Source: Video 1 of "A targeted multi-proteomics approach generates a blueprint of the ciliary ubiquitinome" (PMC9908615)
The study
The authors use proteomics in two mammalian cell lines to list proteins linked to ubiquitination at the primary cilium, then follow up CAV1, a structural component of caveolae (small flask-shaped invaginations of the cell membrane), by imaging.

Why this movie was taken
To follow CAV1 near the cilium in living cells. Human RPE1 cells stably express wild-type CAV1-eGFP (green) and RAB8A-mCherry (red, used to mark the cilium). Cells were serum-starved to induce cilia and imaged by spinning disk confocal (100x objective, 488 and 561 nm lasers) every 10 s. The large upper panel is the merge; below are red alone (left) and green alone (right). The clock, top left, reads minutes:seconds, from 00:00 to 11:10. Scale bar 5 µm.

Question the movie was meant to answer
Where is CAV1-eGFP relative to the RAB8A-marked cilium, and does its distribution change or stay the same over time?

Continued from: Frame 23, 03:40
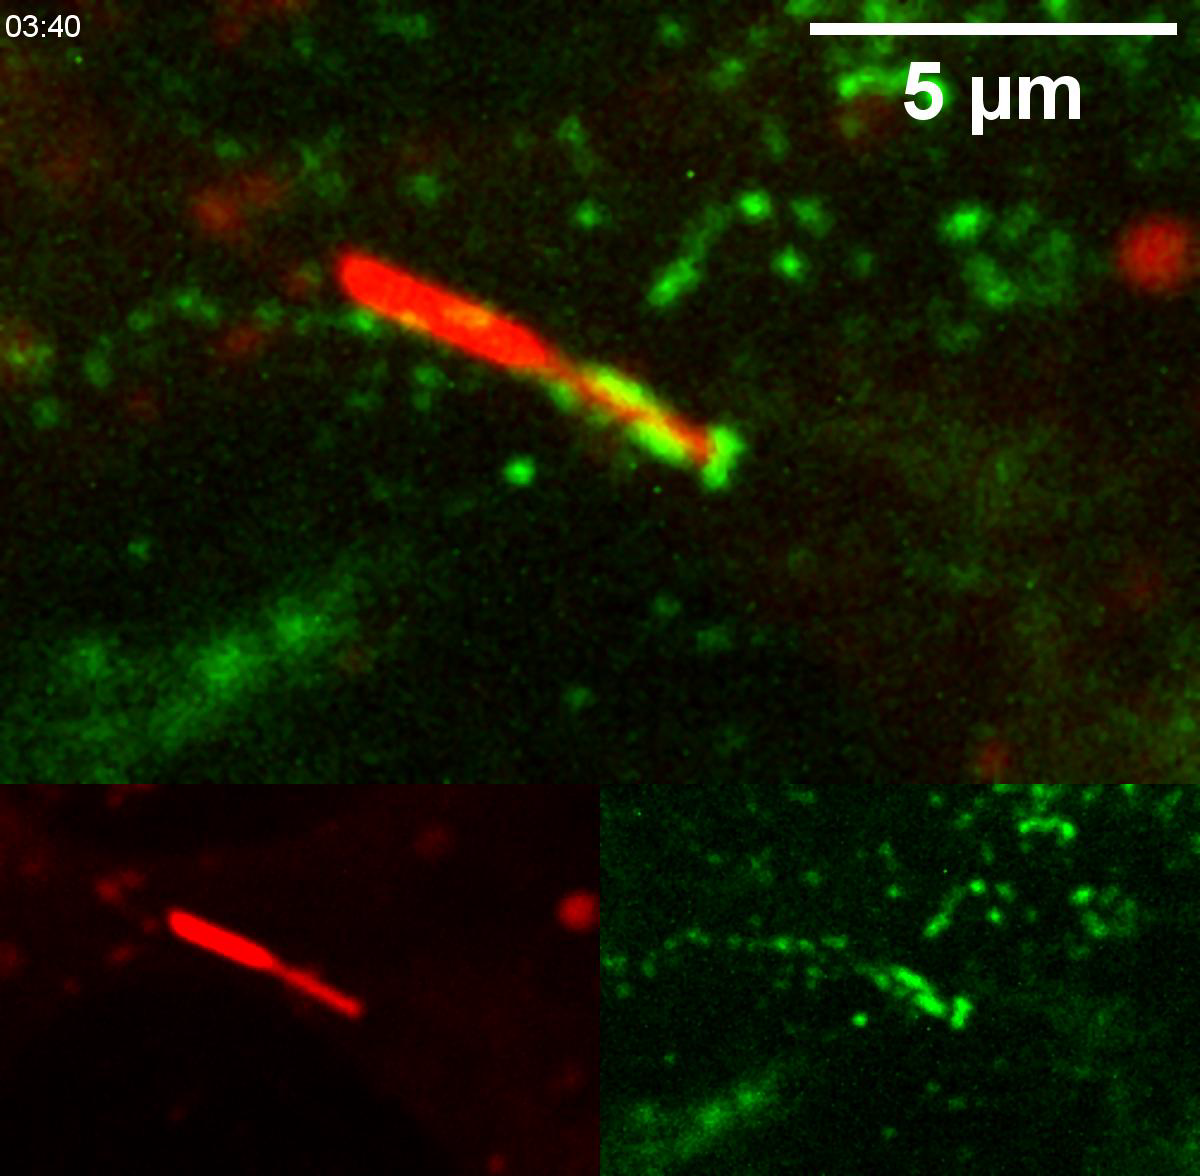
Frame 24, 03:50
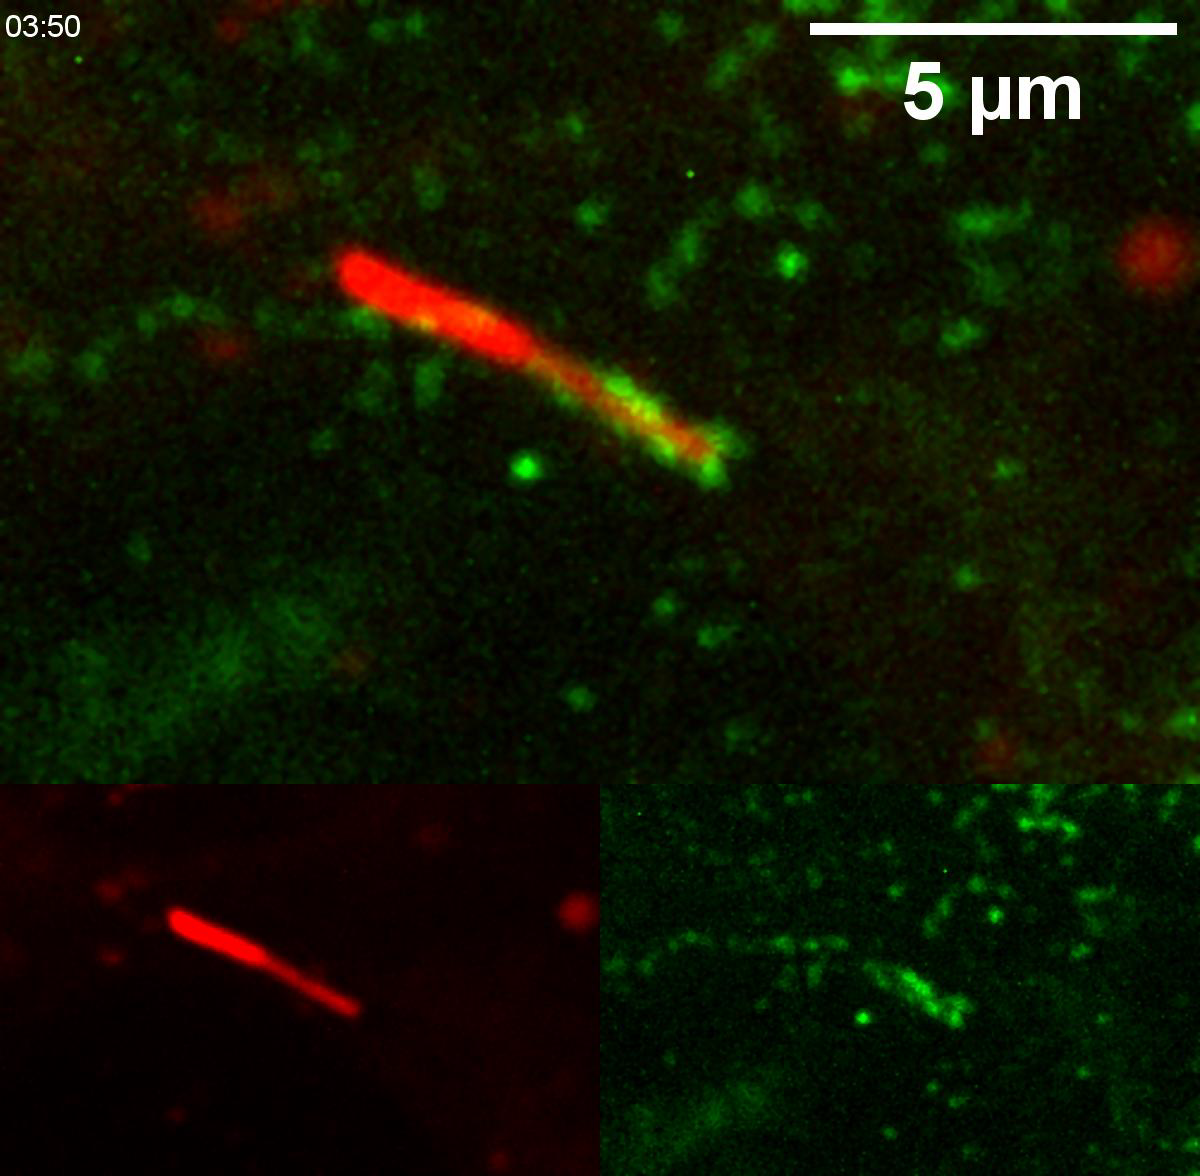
The cilium keeps its RAB8A-rich membrane where the preceding 50 s of creep left it, so the advance pauses over this 10 s. RAB8A dims along the shaft, making the brightest core of the wide segment look shorter, but once the dimming is allowed for, the edge of that segment lies within about 0.1 µm of its place at 03:40. Both ends of the shaft also hold still. There is therefore no good evidence of a return toward the presumed tip, and the apparently smoother neck could also come from the weaker signal.

The CAV1 sheath keeps its place and its two flanking tracks, though both tracks and the basal hook dim and lose definition. The hook opens into two lobes, one nearly continuous with a track, which need not be real remodelling. CAV1 dims at many distant sites and the large RAB8A compartment fades too, while the punctum near the base stays bright. A small focus change, rather than loss of either protein, probably explains this, because structures across the cell would have to lose signal together.

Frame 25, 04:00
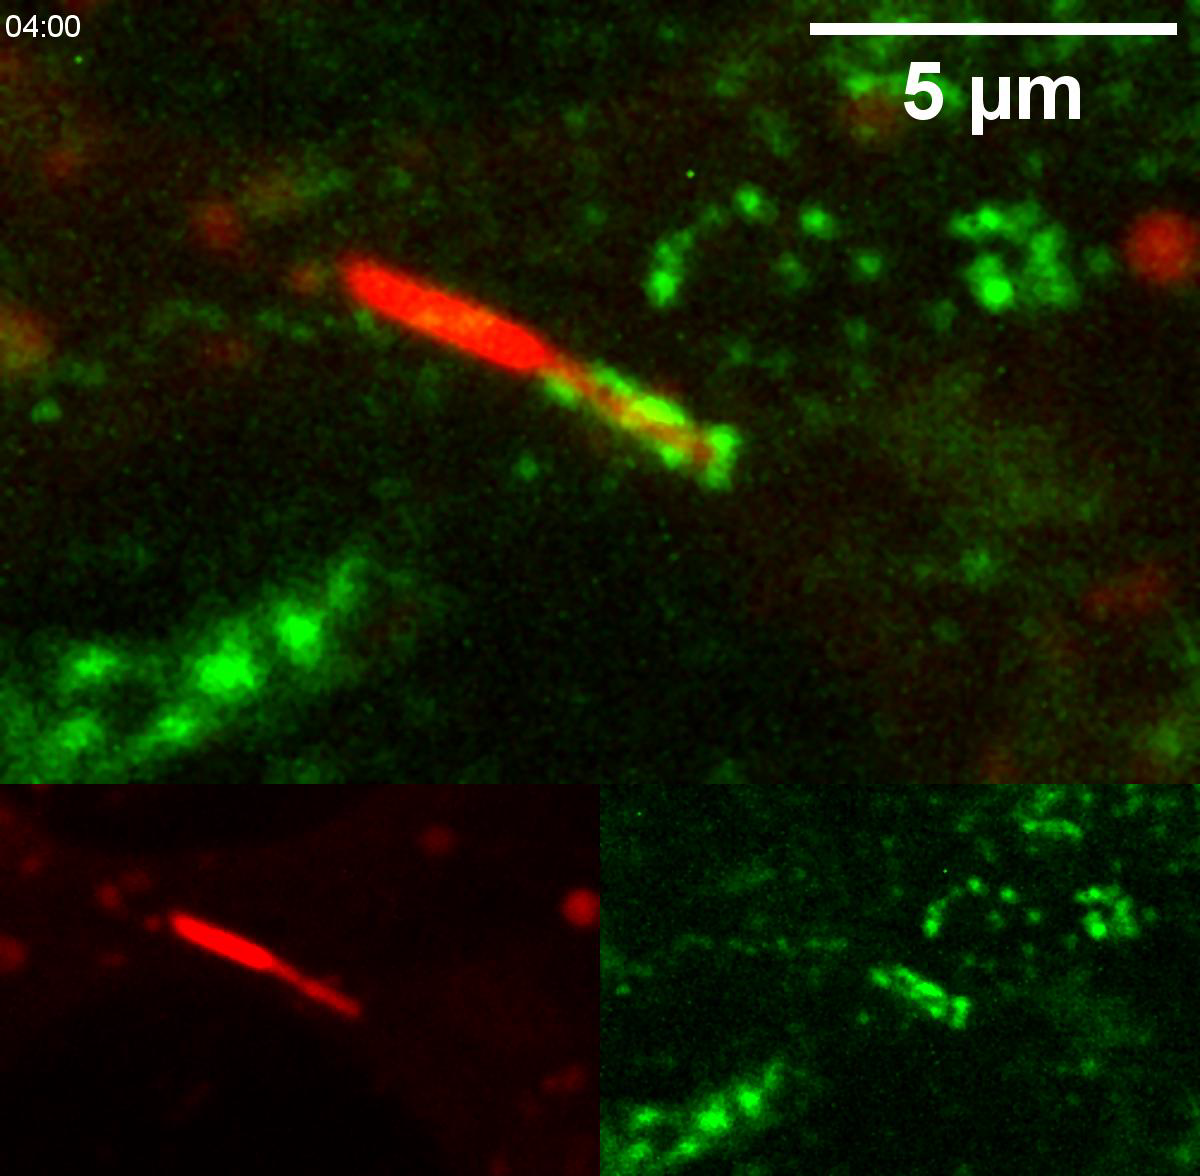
The cilium keeps its two domains, a wide RAB8A-rich segment and a thin shaft in the CAV1 sheath, while the optical section probably shifts in depth. Large CAV1 assemblies sharpen where only haze lay before, a distant CAV1 cluster resolves into a rosette, and the punctum near the base fades in place. Recruitment at so many separate sites within 10 s is unlikely. Because the bulge survives this shift, moving at most about 0.2 µm toward the presumed base, its shape is unlikely to be purely a focus effect.

The CAV1 sheath now resolves as two tracks with a cup around the basal end and a bead at the neck. That bead was only a faint haze 10 s earlier, so it may have been present but out of focus rather than newly arrived. CAV1 flanking a slender RAB8A core fits a coated pocket around the shaft. The rosette resembles caveolar clusters known from other cells, though light microscopy cannot confirm caveolae.

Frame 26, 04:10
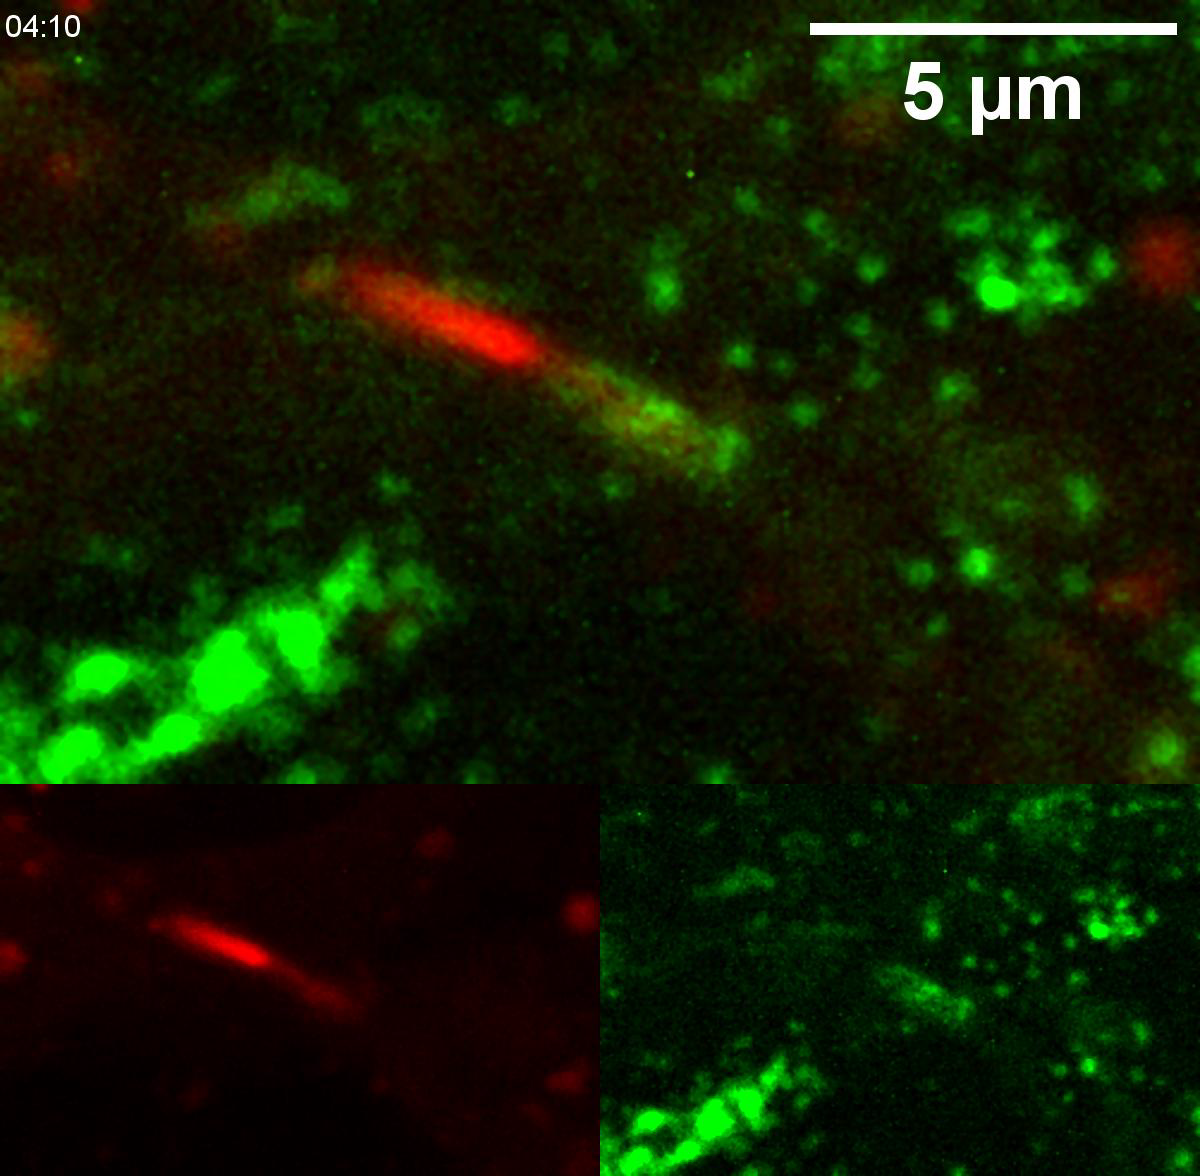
The cilium probably keeps its two-domain shape and CAV1 sheath while the optical section moves further out of its plane, continuing the depth shift I inferred at 04:00. RAB8A dims and blurs along the shaft, most clearly toward the tip, and the two CAV1 tracks blur into one haze. At the same time, the large CAV1 assemblies away from the cilium brighten sharply in place, and puncta appear at many sites around the rosette. Losing one CAV1 pool and recruiting another across the cell within 10 s is unlikely.

The neck remains within about 0.1 µm of its previous place, so the membrane bulge shows no clear movement. The tip's taper is not good evidence of deflation, since a slightly tilted cilium would fade unevenly.

The new plane probably lies nearer a caveola-rich cell surface, placing the sheath and much of the other CAV1 at different depths. The rosette keeps its brightest bead but loses part of its outline, so it probably extends in depth.

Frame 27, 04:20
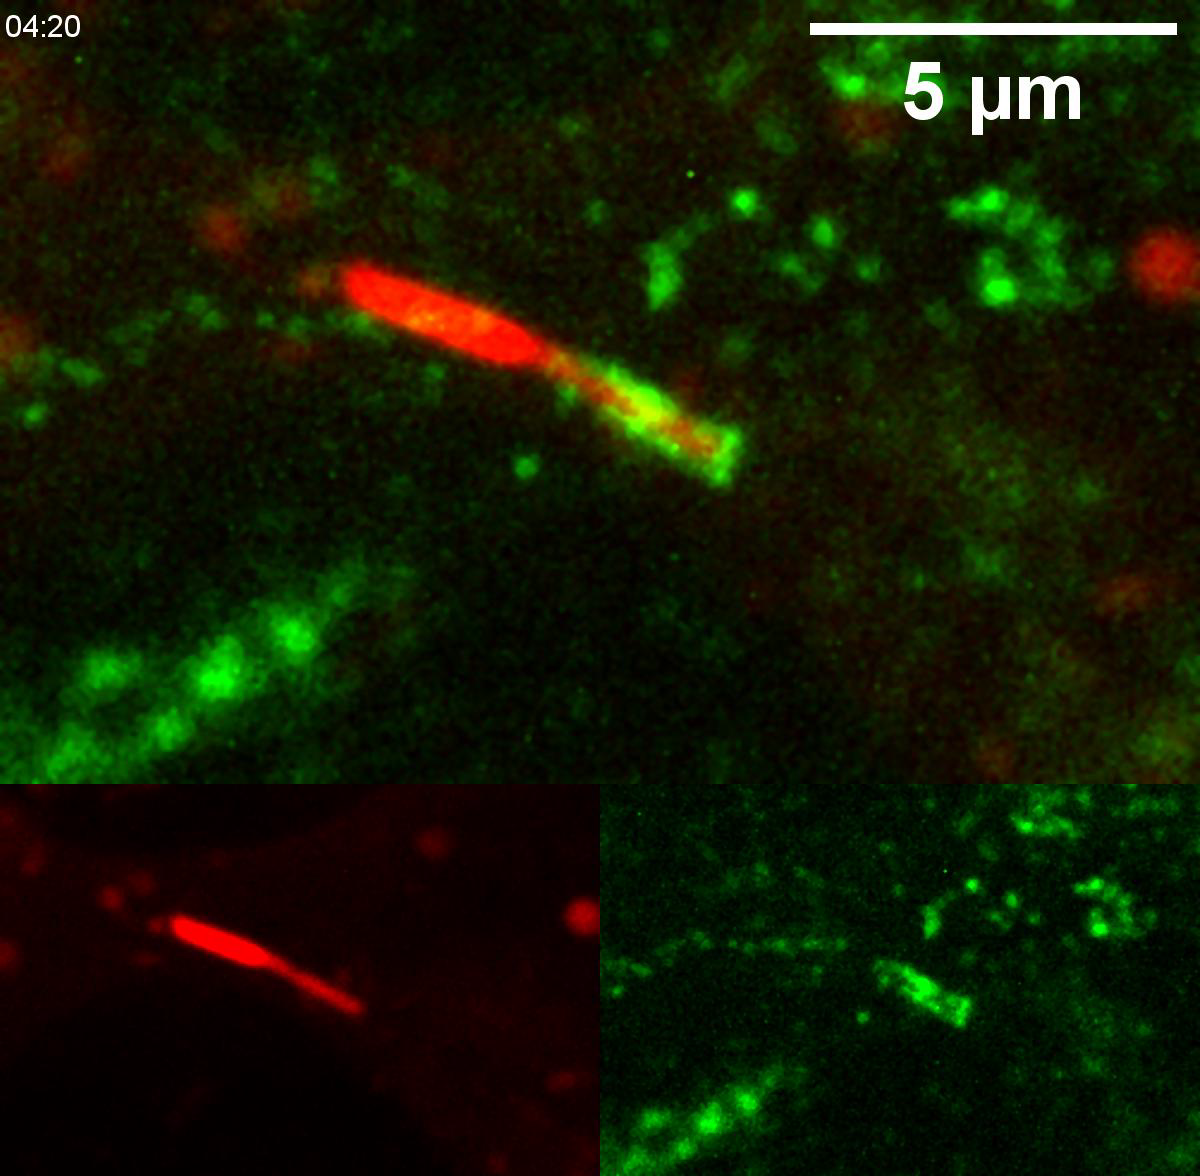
The cilium has kept its membrane bulge and CAV1 sheath, and both resolve again as the optical section returns to their plane. RAB8A once more fills a blunt-tipped wide segment and a slender shaft, with the neck within about 0.1 µm of its place at 04:10. This supports my reading that the tapered tip was a depth effect, not deflation. The large CAV1 assemblies dim and blur in place as the cilium sharpens, as expected if the two lie at different depths.

The CAV1 sheath again forms two tracks around the thin RAB8A core, about 2.5 µm long, joined by a cap across the presumed base. Recovery of this arrangement favours a persistent coated pocket over repeated loss and recruitment of CAV1. The CAV1 string leading to the tip also reappears, probably as membrane-associated CAV1 in the cilium's plane. The CAV1 rosette now looks like an open arc, but the focus change prevents me from calling this remodelling.

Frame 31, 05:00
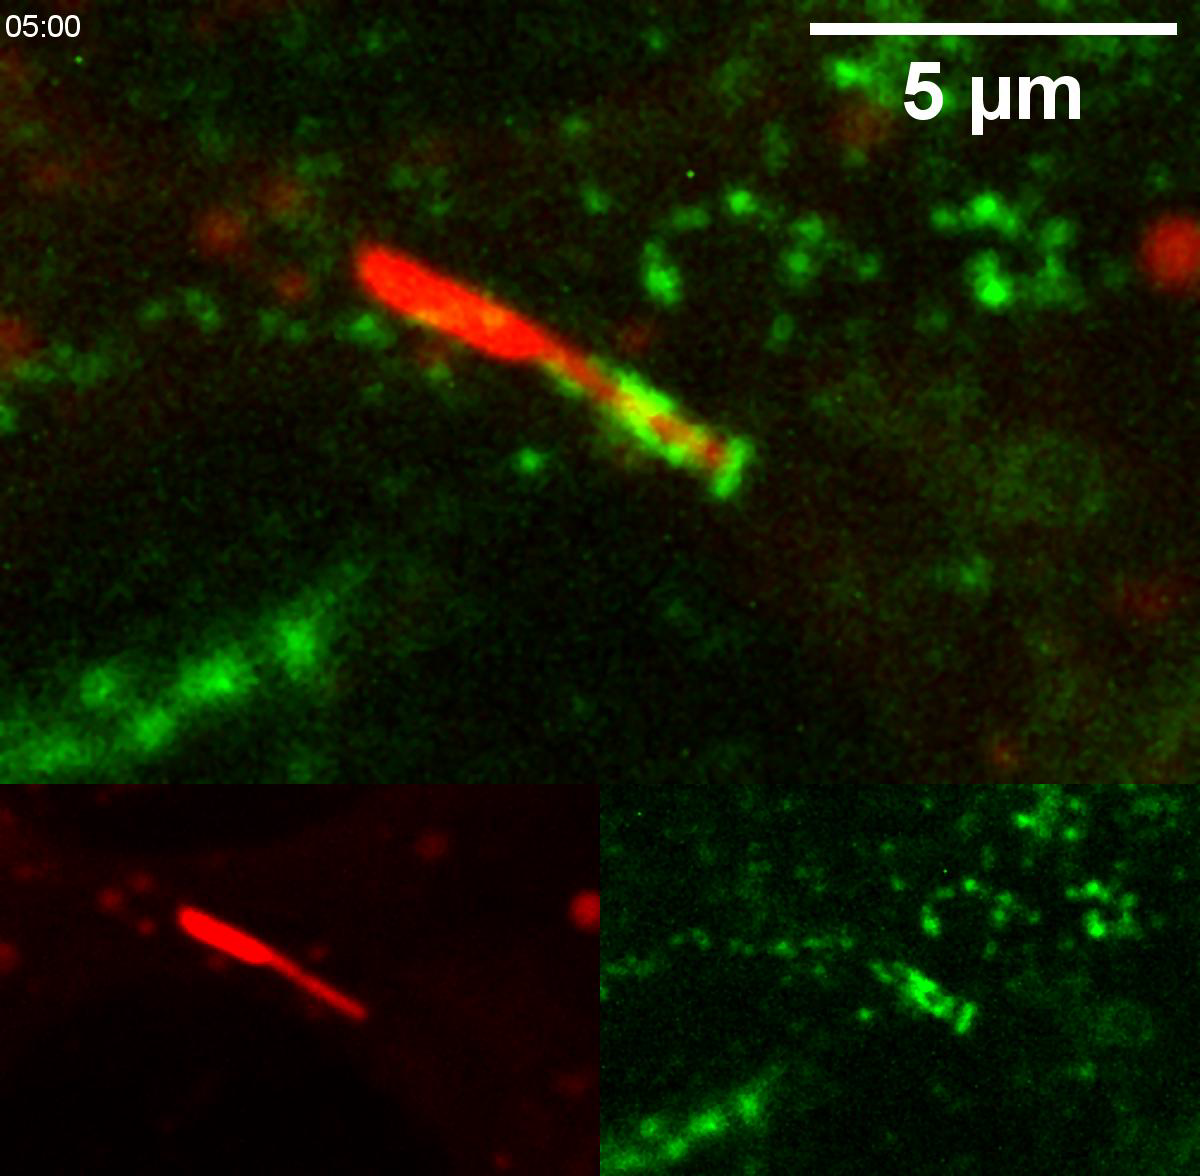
The cilium straightens without redistributing its RAB8A-rich membrane. The tip swings sideways by about 0.3 µm, mostly gradually over the 40 s, while the neck, base and nearby CAV1 punctum stay almost in place. A slight bend at the neck is lost and the wide segment lines up with the sheathed shaft. Primary cilia are generally non-motile, so fluid, neighbouring structures or cytoskeletal forces probably deflect the freer tip. A held pocket could explain why the proximal part hardly moves. The wide segment keeps its length (about 2.8 µm), so bending and bulge movement can occur separately.

The CAV1 sheath looks more compact at 04:30 and 04:40, then stretches back toward the neck. By 05:00 its basal cap stands out as a crossbar beyond two tracks: CAV1 shifts locally within a persistent coat.

The CAV1 rosette resolves into separate beads, consistent with clustered assemblies, though a small focus change could contribute. A RAB8A spot at the tip ends up farther away, so this probable vesicle shows no sign of fusing.

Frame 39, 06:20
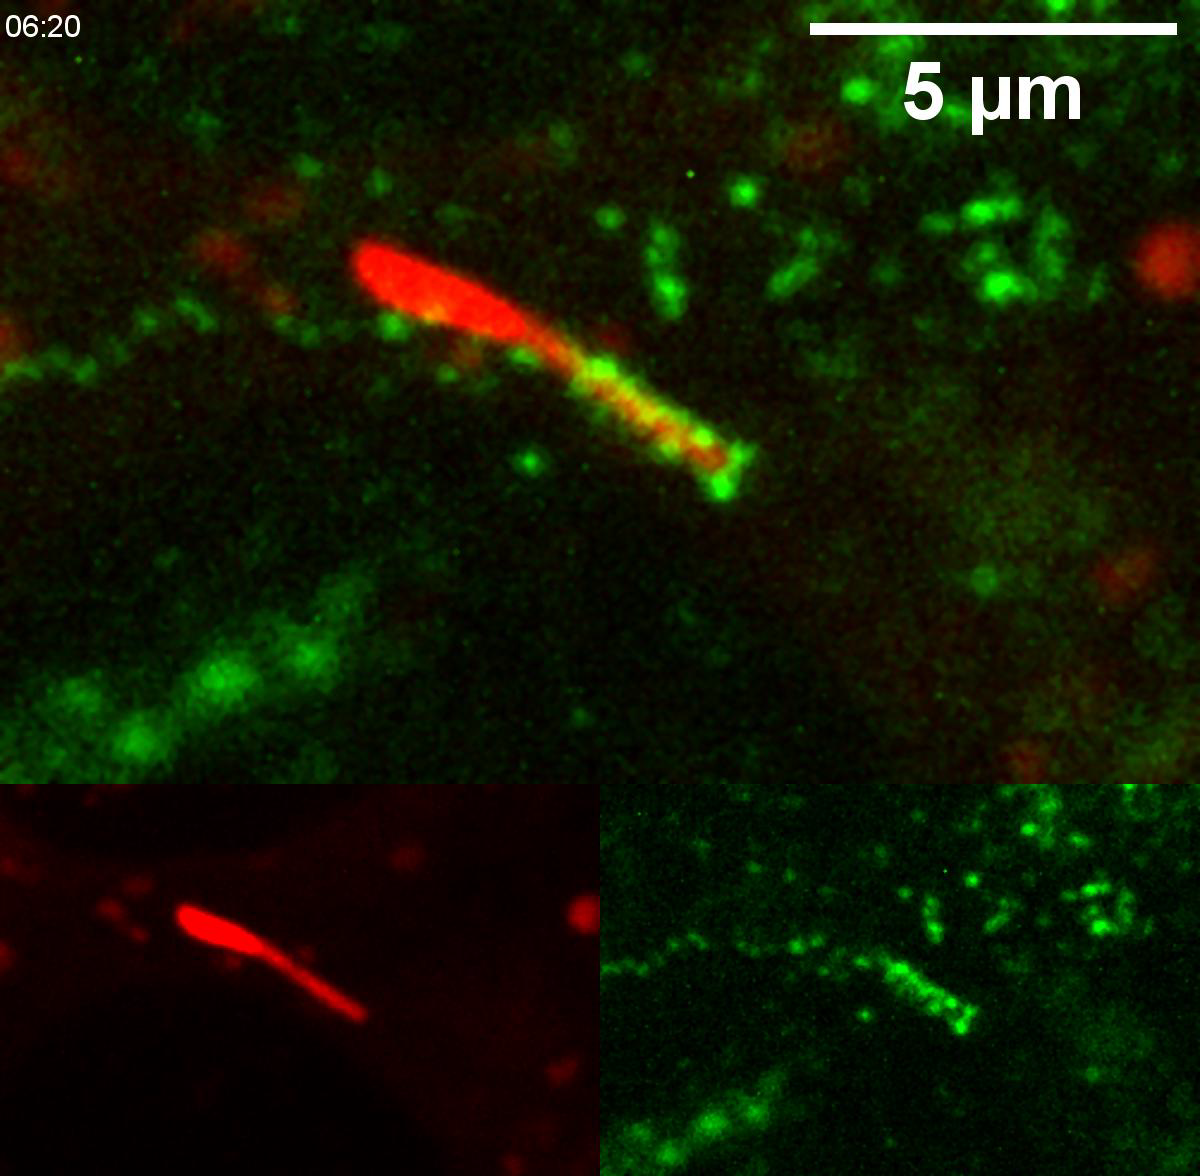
The cilium squeezes its RAB8A-rich bulge toward the presumed tip, turning an almost cylindrical wide segment into a teardrop. The neck retreats by about 0.15 µm before 05:40, holds until 06:00, then retreats another 0.2 µm by 06:20, mostly in one 10 s step, and softens into a taper while both ends stay nearly fixed. The middle of the shaft bows slightly by 06:20. Stepwise movement of membrane or fluid within the cilium is probable, although bending could exaggerate the taper.

The CAV1 sheath stays about 2.5 µm long and hooked at the base as it reorganises. One track dominates at 05:40, two more even tracks return by 05:50, and by 06:20 beads sit closer to the RAB8A core, reaching almost to the taper. CAV1 assemblies therefore probably shift within a lasting coat, perhaps as the pocket fits more closely around the shaft.

The open arc of CAV1 beads nearby separates into short rows by 05:40 and stays that way, consistent with clustered assemblies rearranging. The punctum near the base remains crisp and in place, so a large focus change is unlikely, though a small one could contribute.

